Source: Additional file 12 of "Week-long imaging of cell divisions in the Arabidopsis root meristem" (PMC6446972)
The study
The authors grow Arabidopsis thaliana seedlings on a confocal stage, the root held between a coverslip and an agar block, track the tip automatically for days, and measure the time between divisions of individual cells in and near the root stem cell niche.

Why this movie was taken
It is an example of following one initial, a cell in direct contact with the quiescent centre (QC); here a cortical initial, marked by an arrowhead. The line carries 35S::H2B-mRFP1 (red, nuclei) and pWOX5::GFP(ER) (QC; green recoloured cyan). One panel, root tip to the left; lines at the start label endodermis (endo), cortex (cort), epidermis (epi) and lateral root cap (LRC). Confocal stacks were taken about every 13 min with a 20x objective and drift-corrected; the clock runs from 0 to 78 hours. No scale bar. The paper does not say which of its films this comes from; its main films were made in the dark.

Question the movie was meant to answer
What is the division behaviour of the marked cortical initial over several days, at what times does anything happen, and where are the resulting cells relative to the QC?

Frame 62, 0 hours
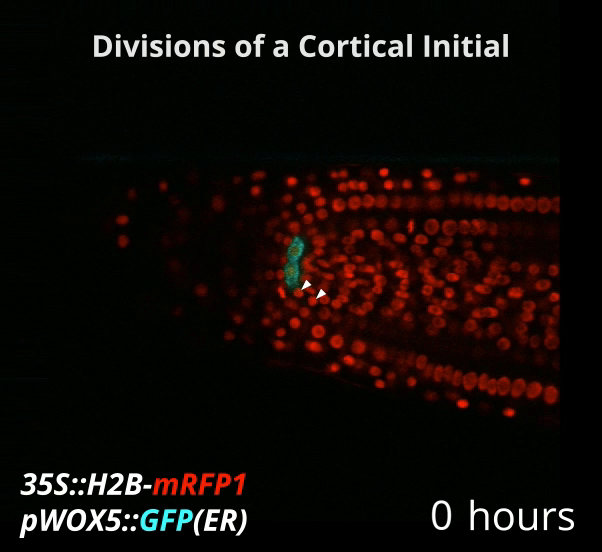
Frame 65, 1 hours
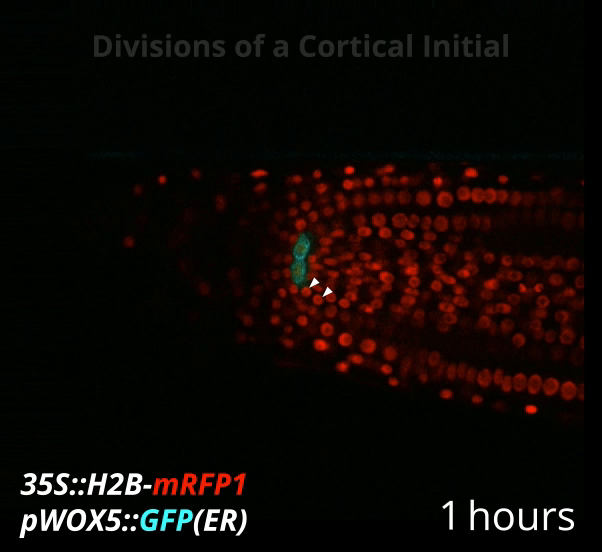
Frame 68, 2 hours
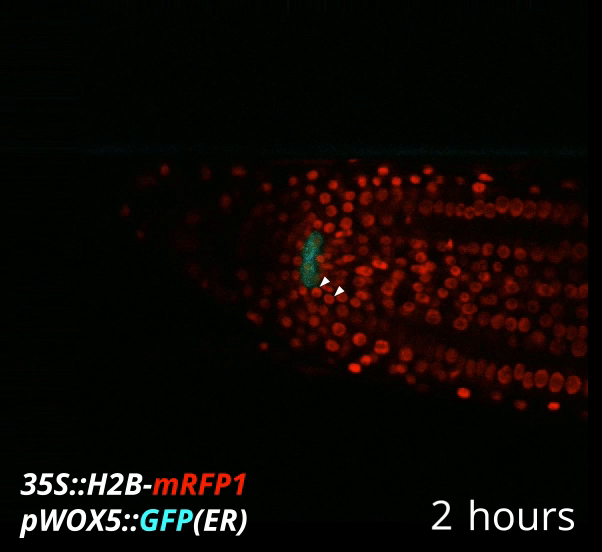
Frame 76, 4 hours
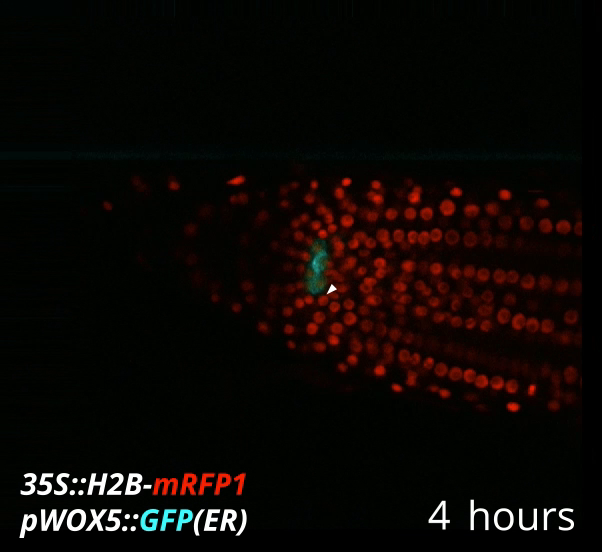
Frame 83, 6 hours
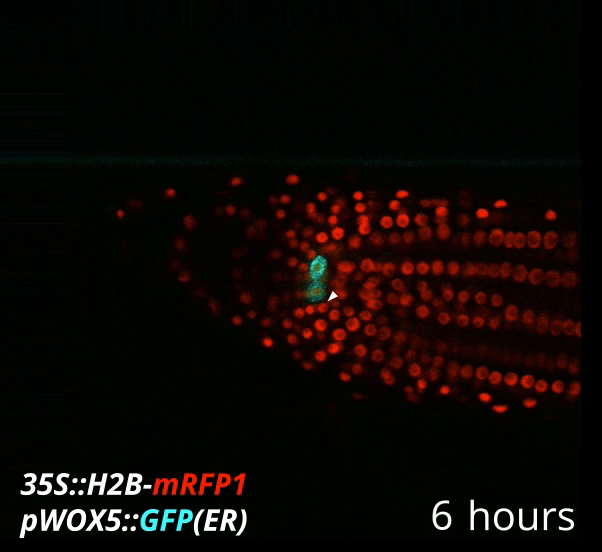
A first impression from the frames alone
Cycle length falls step by step with displacement, and the initial waits about two cycles of its neighbours. Seen: the marked cell divides in the first quarter hour and again at 75-76 h, a cycle of about 75 h. The probable sister divides at 40 h. The sister's farther daughter divides at 63 h (about 23 h old) and the nearer at about 70 h (about 30 h old). The initial divides about 5 h after the nearer branch has completed its second cycle, so one initial cycle yields about four displaced cells. Established: S-phase labelling found stem cells dividing about half as often as transit-amplifying cells. Inference: distance from the QC may set cycle length within one or two cells, even between daughters of one division. Inherited timing or a root changing over three days could give the same numbers.

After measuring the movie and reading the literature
Root cells divide faster away from the centre
In one cell family, a root stem cell touching the quiescent centre took about 77 hours to divide again while three displaced relatives took about 41, 31 and 23.5 hours, a gradient that the source paper itself measured and plotted.

What could not be tested comes first: this is one lineage in one root, and nothing here tests why the cycle lengths differ. Separating position from time and inheritance needs other lineages or perturbed roots, and the interval table was unavailable.

The observation holds. The marked cortical initial beside the quiescent centre (QC) divides between frames 60 and 61 and again at 360-361. The displaced cell next to it divides at 219, that cell's farther daughter at 310 and its nearer daughter at 339, each caught in anaphase. A kymograph shows the same splits beside an undivided initial.

The weak point is whether the displaced cell is the sister, since her arrowhead disappears after about frame 73 and the root rotates. Checking my tracks against the images showed that my forward seeds were misplaced, so I withdraw those. The clean evidence is the backward track from the dividing nucleus, which reaches the labelled sister without a missed step. One alternative track from the same nucleus led to the initial, but with 43 missed steps. Sampled images keep the three cells apart. I put misassignment at about 8%.

The clock gives 75.6, 39.8, 30.3 and 22.9 h. A jump every 5.25 frames suggests dropped stacks; allowing for them gives about 77.4, 40.8, 31.0 and 23.5 h.

The interpretation is partly supported. The initial was slower than all 3 displaced relatives, and in the single daughter pair the farther cell was faster. But the sister and her nearer daughter both spent their cycles at position 2, taking 41 and 31 h, so the staircase is not one of displacement alone. Generation, time, inheritance and chance remain open.

The finding is not new. The source paper's main result is this gradient: medians of 58.6, 27.3 and 22.9 h at positions 1, 2 and 3, flat beyond, with this movie cited as its example. Fig. 3 has cortex points near 77, 40.7, 31 and 23 h at the right positions, the last two partly hidden. They are probably these cells; that is inference. The cortex alone shows the step from position 2 to 3. Earlier S-phase labelling gave the 1:2:4 rate ratio for QC, stem and transit-amplifying cells. The authors say that the source of the signal is unknown.

Neither other movie opened follows an initial with daughters; the endodermal transit cell cycles in roughly 22 h. What is left is one pedigree written out, of low interest.

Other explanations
1. Time, generation or chance. 41 and 31 h at the same position speak for a contribution (about 40%). As the main cause about 10%: the two daughters of one division differ by 7.5 h from the same start, and mitosis counts are roughly steady after an early dip.
2. Unequal inheritance at division instead of position: cannot be separated here, about 15%.
3. Wrong sister: about 8%. Against: arrowheads, a clean backward track, and sampled frames. For: one alternative backward track led to the initial, and the root rotates in a single optical plane.
4. Missed division of the initial: about 2%. Against: no split in the kymograph from frame 160 or in sampled frames before it.
5. Clock or splice artefact: about 2% error in hours only.

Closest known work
PMC6446972 (opened): same film and same gradient, pooled over four roots; what is left is only the written-out pedigree. PMC3841101 (passages opened): F-ara-EdU pulse-chase; QC cells divide at half the frequency of stem cells and a quarter of that of transit-amplifying cells; same direction, without live lineages. PMC10866714 (passages opened): live imaging of ground-tissue divisions; about division plane, with no interval gradient in the passages read. PMC10095808 (search abstract only, not opened): proposes a non-cell-autonomous role of WOX5 in the cortex/endodermis initial.

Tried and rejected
Dropped frames as a source of false hours: real, but only about 2%. Automatic forward tracking of the sister and initial: seeds were wrong, so those two tracks are withdrawn as evidence. Next cell in the file as a position-4 control: it divides at frame 293, but its birth near frames 210-213 is confused by an overlapping file, so no interval is claimed. Additional file 7 was requested after the call limit.

